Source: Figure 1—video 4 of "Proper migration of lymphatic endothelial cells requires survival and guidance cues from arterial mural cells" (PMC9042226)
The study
The authors image the trunk of living, anaesthetised zebrafish embryos to examine lymphatic endothelial cells and mural cells, the cells that form along the arterial intersegmental vessels, and whether the two cell types have anything to do with each other. Earlier work had shown that lymphatic endothelial cells first collect at the horizontal myoseptum and later move dorsally or ventrally from it.

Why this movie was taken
It is part of the basic description, in embryos with no drug or ablation mentioned, filmed by confocal time-lapse in the trunk from 2 days post fertilization. TgBAC(pdgfrb:GAL4FF);(UAS:GFP) is green and marks pdgfrb-expressing cells, with high expression in mural cells. Tg(-5.2lyve1b:DsRed2) is grey and marks lymphatics and veins. The right panel is the merge; the left panel appears to be the lyve1b:DsRed2 channel alone in inverted grey (dark is signal). The printed clock, apparently h:min:s, runs from 00:00:00 to 14:38:55. No scale bar is visible in the frames seen.

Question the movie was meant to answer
How do the lyve1b-labelled cells and the pdgfrb-labelled cells each behave over time, and how are they positioned relative to each other?

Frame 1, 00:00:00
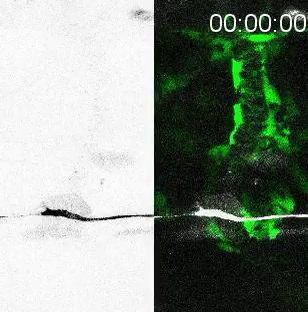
The trunk wall here contains two labelled populations. Lymphatic endothelial cells (LECs), reported by lyve1b:DsRed2, are known to arise from the cardinal vein and collect at the horizontal myoseptum as parachordal cells, before moving dorsally or ventrally to build the trunk lymphatics. Mural cells, with high pdgfrb-driven GFP, wrap vessels, support their walls and can supply guidance or growth signals to neighbours. The movie asks whether LECs, on leaving the myoseptum, take a route related to these cells.

At the start, the LEC is still at the myoseptum: a thickened region, probably the cell body, tapers into long, thin processes along the anterior-posterior axis, with only a short spur pointing dorsally. One cell or several joined end to end could make this strand. Dorsal to it, elongated pdgfrb-positive cells already form two broken columns, presumably along intersegmental vessel walls; the endothelium is unlabelled, so arterial identity, and whether the columns flank one vessel, cannot be judged here. More rounded pdgfrb-positive cells sit at the myoseptum and overlap the strand, though overlap in a projection does not prove contact. No LEC lies along the columns, so the mural cells are in place before any LEC migration there.

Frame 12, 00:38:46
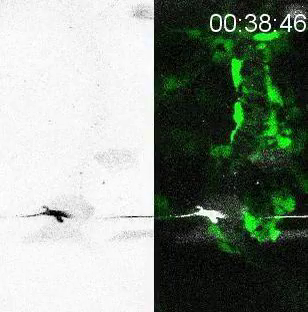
The LEC is letting go of its strand along the myoseptum and becoming a compact, exploratory cell. Between about 13 and 26 minutes the thick link from its body to the neighbouring strand thins to almost nothing, and by 38 minutes a clear gap separates them, while the process on the other side persists. The two facing ends pull back from each other, which suits either two LECs parting at a junction or one cell retracting a long process; a residual thread too faint to detect remains possible. Actomyosin contraction and loss of adhesion probably drive this.

Meanwhile the cell body keeps its small dorsal spur and pushes out a blunt ventral lobe, first a nub at 13 minutes and then steadily larger, toward a faint pdgfrb-positive cell below. It is thus probing both ways without having chosen a route. The pdgfrb-positive columns hold their positions, so the LEC is the mobile partner so far.

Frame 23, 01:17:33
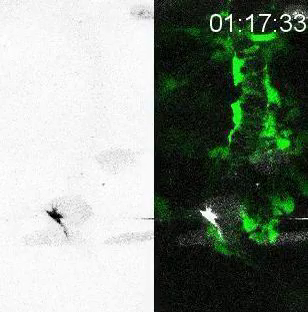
The LEC has given up its attachment along the myoseptum and is turning its axis from anterior-posterior to dorsoventral, probably as Rac-driven protrusion shifts to new sites while Rho-driven contraction pulls in the old process. The remaining myoseptal process shortens by 51 minutes and is almost gone by 64, and the facing strand also retreats further, so the gap widens from both sides.

The cell then tests both directions. A slender dorsal protrusion stands out at 64 minutes but is reduced to short spikes by 77, while the blunt ventral lobe sharpens and extends a long, thin process. The body itself has barely moved, so this is polarisation and probing rather than migration.

The ventral process overlaps the faint, elongated pdgfrb-positive cell and runs roughly parallel to it. That could reflect adhesion or local guidance, or a shared tissue cleft; depth is unresolved. The brighter dorsal columns stay in place, still without LEC contact.

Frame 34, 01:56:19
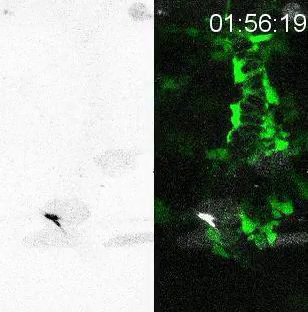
The LEC abandons its first ventral probe, rounds up completely, then re-polarises. By 01:30 the ventral process is a thin, curved thread with a small swollen tip and the body is compact. By 01:43 both this thread and the dorsal spikes are gone, leaving a smooth oval. By 01:56 the cell has elongated obliquely again, with a stout ventral lobe, a faint thread beyond it and a pointed opposite end. The earlier turn to a dorsoventral axis was therefore not a stable commitment.

Rounding with a trailing thread that resembles a retraction fibre could mean mitosis, and the two-lobed shape afterwards might be two daughters, but no separation is resolved. A contractile collapse followed by fresh protrusion fits too. The renewed ventral lobe again points toward the faint pdgfrb-positive cell.

The neighbouring myoseptal strand has almost left view. The dorsal mural cells stay put, but fine pdgfrb-positive rungs now bridge the columns more clearly, suggesting processes wrapped around one vessel.

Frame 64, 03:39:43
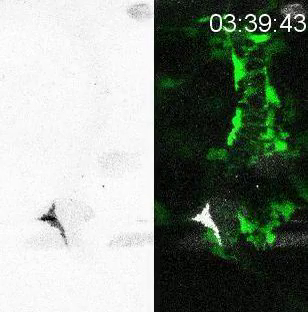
The LEC now holds one protrusion while repeatedly testing another, and its body still has not left the myoseptum. The ventral process persists throughout and lengthens, overlapping the faint pdgfrb-positive cell. By contrast, a thin dorsal process appears by 02:09, dwindles between 02:48 and 03:00, then regrows from 03:13 onto a broader base by 03:39. With a short point along the myoseptum, the cell becomes three-pronged and more spread. Adhesion probably stabilises the ventral process, perhaps to the pdgfrb-positive cell or to matrix beside it, while Rac-driven dorsal protrusions form and collapse. No second cell body has separated, which weakens the mitosis reading of the earlier rounding.

The dorsal mural cells keep their places but remodel. The upper cell of one column goes from blocky to spindle-shaped, tapering both ways along the presumed vessel axis. The lower one thins as its ventral tail thickens, and its dorsal end draws back, so the space between the two widens by 03:39. They are probably redistributing along the vessel wall rather than steadily extending their coverage. The LEC has not touched them.

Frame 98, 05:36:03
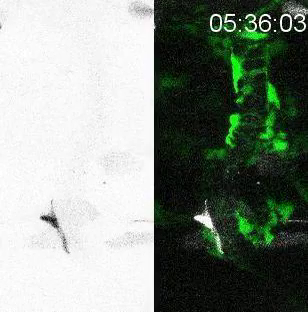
The LEC drops both of its vertical probes and then rebuilds them, so its ventral protrusion was less stable than I suggested earlier. The dorsal prong is gone by 04:05, leaving a bent cell with one arm along the myoseptum and one ventral. Between 04:31 and 04:57 the ventral arm collapses into a compact wedge, then regrows as a short spike by 05:10 and a long, thin process by 05:36, when a fine dorsal thread also returns. Protrusion and contraction probably alternate, with the body still anchored at the myoseptum.

The new ventral process retraces nearly the same path over the faint pdgfrb-positive cell, which suggests a favoured track: the cell itself, nearby matrix or a tissue cleft. A thin neighbouring lyve1b-positive process has also re-extended along the myoseptum, without reaching this LEC.

The dorsal mural cells hold their overall position, but the lower cell of one column pulls its dorsal end back further and becomes more compact there, leaving its gap to the upper cell almost empty of signal by 05:36. Mural coverage here is therefore still being withdrawn as well as extended. LEC contact with these columns is still absent.

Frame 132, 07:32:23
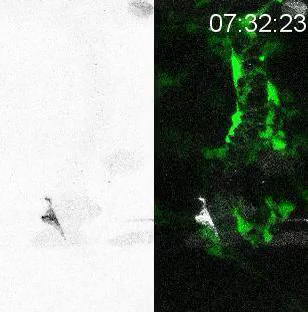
The LEC is shifting its protrusive balance from ventral to dorsal, though its body remains at the myoseptum. Its dorsal thread, still out at 05:48, is gone by 06:27, leaving a compact body with one stout ventral arm. That arm stays long until about 06:53, then shortens and thins, while by 07:32 a new dorsal process has grown on a broad base with a hooked tip. Actin assembly has probably moved to the dorsal side, perhaps as ventral adhesions weaken, but earlier dorsal probes also collapsed, so this is not yet commitment. The ventral tip now ends short of the far part of the faint pdgfrb-positive cell, so that overlap has not held the LEC there.

Along one dorsal column, the upper mural cell's ventral tip lengthens and the lower cell turns from blunt to tapered, so by 07:32 a thin pdgfrb-positive bridge spans their former gap. They are probably extending coverage along the vessel wall, although true contact is unresolved. The new dorsal LEC process remains well short of this column.

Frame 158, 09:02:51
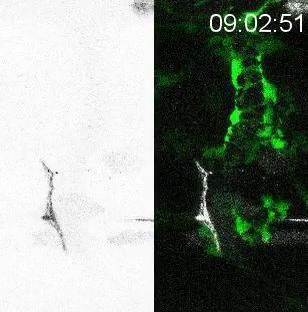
The LEC now makes its first sustained dorsal extension, becoming a long bipolar cell aligned dorsoventrally. From 07:45 to 08:11 the short dorsal stub shoots out as a thin thread. It pauses at 08:24 while its tip forks, advances again by 08:49, then thickens without lengthening. Actin-driven probing probably leads, and cytoplasm flowing in behind consolidates the process; the slimmer body by 09:02 fits this, though a short spur still marks its place at the myoseptum.

The ventral arm also regrows, by 07:45, along its old track to the far part of the faint pdgfrb-positive cell. My suggested shift from ventral to dorsal was therefore wrong: both arms now coexist.

The dorsal fork lies just short of the faint pdgfrb-positive cell at the foot of the nearer column, with one branch angled past it and a shorter one toward the column. This could be sampling of a mural-derived cue, but no contact is resolved. In the opposite column, the upper mural cell sends a thin process dorsally, while the nearer column's lower cell keeps a beaded ventral tail.

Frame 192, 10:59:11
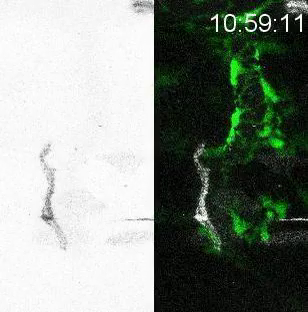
The LEC resolves its dorsal fork by keeping one branch, which then reaches the faint pdgfrb-positive cell beside the nearer mural column's foot. The branch angled away stalls until 09:41, while the one aimed at the column grows until its tip lies just beneath that faint cell, making a Y. The roles then swap: from 09:54 the column-directed branch thins and shortens, and is gone by 10:20, while the other lengthens past the level of the faint cell. That branch broadens and splits at its tip by 10:20, hooks around the end of the cell by 10:33, then thickens by 10:59.

Growing closest to the column was therefore not enough to keep a branch. The later turn could reflect a short-range cue or adhesion, or a tissue cleft; the signals abut, but contact is unproven. The faint cell may not be a mature mural cell, since weakly pdgfrb-positive mesenchyme also lies around trunk vessels (PMC8537713).

The dorsal process widens and gains signal, so cytoplasm is probably flowing into it, although the myoseptal spur and ventral arm persist. From about 09:54 its upper part shows two bright edges with a paler centre, which could mean a flattened sheet, two strands or an early lumen.

The column's lower mural cell elongates, its beaded ventral tail filling into a thicker process by 10:59, while its link to the upper cell dims.

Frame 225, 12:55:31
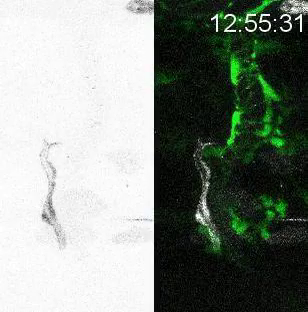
The LEC now reaches the nearer mural column for the first time, but does not hold on. By 11:12 its hooked dorsal tip sends a fine thread past the dorsal side of the faint pdgfrb-positive cell, ending just short of the column. The thread meets the tapered lower mural cell by 11:25 and still overlaps it, as an arch, at 11:37. By 11:50 it has withdrawn, leaving a short tip that is blunt at 12:29. By 12:42 the tip is forking again, and at 12:55 a thin branch points back toward the column. Repeated probing in this direction suggests a local mural cue or a favoured matrix path, though contact in depth is unproven and any adhesion was brief.

Behind this labile tip, the main process persists. Its middle keeps about the same width, whereas its upper end broadens again by 12:29 and the ventral arm becomes a wider, blunt-ended process. The paler centre between bright edges now appears along both, so the cell is probably flattening into a sheet, although two parallel strands or an early lumen would look similar. The ventral arm and myoseptal body remain, so the cell has stretched rather than migrated.

The lower mural cell's ventral process smooths into a continuous taper, without moving toward the LEC.

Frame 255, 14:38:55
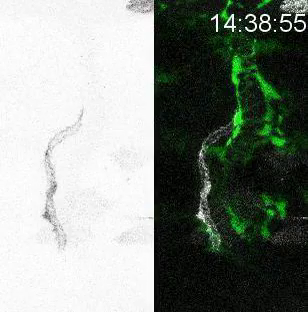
The LEC now reaches the nearer mural column again, and this time it stays and turns to follow it. By 13:08 the fork has resolved in favour of the branch toward the column. That branch crosses dorsal to the faint pdgfrb-positive cell and meets the column's lower mural cell by 13:34. Between 14:00 and 14:13 a fine tip bends dorsally along that cell, then thickens without advancing much by 14:38. About 65 minutes of continuous overlap contrasts with the earlier brief touch and probably reflects adhesion to the mural cell or its matrix, although a vessel-derived cue could also steer the tip, and contact in depth is unproven.

The cell's contents are now shifting dorsally behind this tip. Signal at the myoseptal body falls by about a third while the dorsal process gains about as much, and a dense swelling moves up the shaft from near the myoseptum. It could be cytoplasm, the nucleus, or a second nucleus if more than one cell is present. The ventral arm and a dense spot at the myoseptum remain, so detachment is not complete.

The mural cell keeps its place while its dorsal end tapers and its link with the upper cell brightens and thickens. The LEC therefore came to an established column, rather than the column forming around it.

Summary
LECs at the horizontal myoseptum are the mobile partner here, while pdgfrb-positive mural cells form a largely stationary, remodelling scaffold, presumably on intersegmental vessel walls. The LEC began as part of a strand along the myoseptum, with mural columns already in place dorsally (00:00). Its link to the strand broke by 00:38, and the rest of its myoseptal process was almost gone by 01:04. It rounded up at 01:43, then built and withdrew dorsal and ventral protrusions for about six hours, probably through alternating actin-driven protrusion and actomyosin contraction. A sustained dorsal process grew from 07:45 and thickened by 10:59. Its tip touched the nearer column briefly at 11:25 to 11:37, withdrew, met it again by 13:34 and bent dorsally along it by 14:13, remaining at 14:38. The ventral arm and myoseptal attachment persisted, but in the last 100 minutes about a third of the signal left the myoseptal body as the dorsal process filled, so the cell was stretched and beginning to shift its contents. Meanwhile, mural cells in the nearer column first drew apart, then tapered and extended thin links, which were thicker at the end.

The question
The movie answers the positional question partly. It shows clearly that the LEC detaches, probes and extends dorsally, whereas mural cells keep their places and change shape (compare 00:00, 05:36, 10:59 and 14:38). The columns precede the LEC, whose tip meets the nearer one at 11:25 and again from 13:34, then aligns with it by 14:13. Its ventral arm also overlaps a faint pdgfrb-positive cell in most frames from 01:17 onward, though faint cells may be perivascular mesenchyme rather than mural cells (PMC8537713). Association is therefore visible, but the LEC's long shaft runs beside the column's foot rather than on it. Physical contact, arterial identity and guidance by mural cells are not established: this is a projection of one LEC, with no vessel marker or perturbation.

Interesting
1. The ventral arm collapsed and regrew along nearly the same path (01:17, 05:36, 07:45). This may mark a permissive track: the faint pdgfrb-positive cell, its matrix or a tissue cleft. The retracing is clear, its cause is not. Ablating that cell and imaging matrix alongside LECs would separate these options.

2. The LEC's column-directed branch outgrew its twin until 09:41 but was lost by 10:20, yet the cell later turned to the column, touched it, let go and finally followed it. That suggests short-range adhesion or a local cue rather than long-range attraction. My confidence is low to moderate, from one cell. Tracking many tips, with mural cells ablated locally while the artery is spared, would test it.

3. The dorsal process showed paired bright edges from about 09:54, later seen in the ventral arm too, and the LEC became paler while its total signal did not clearly fall after 07:45. The pallor therefore probably reflects cytoplasm spreading thin; the edges could mean a flattened sheet, two strands or an early lumen. A dense swelling moved up the shaft after about 13:20 while another dense spot stayed at the myoseptum, so one nucleus moving or two cells are both possible. Membrane and nuclear reporters with high-resolution optical sections would decide.

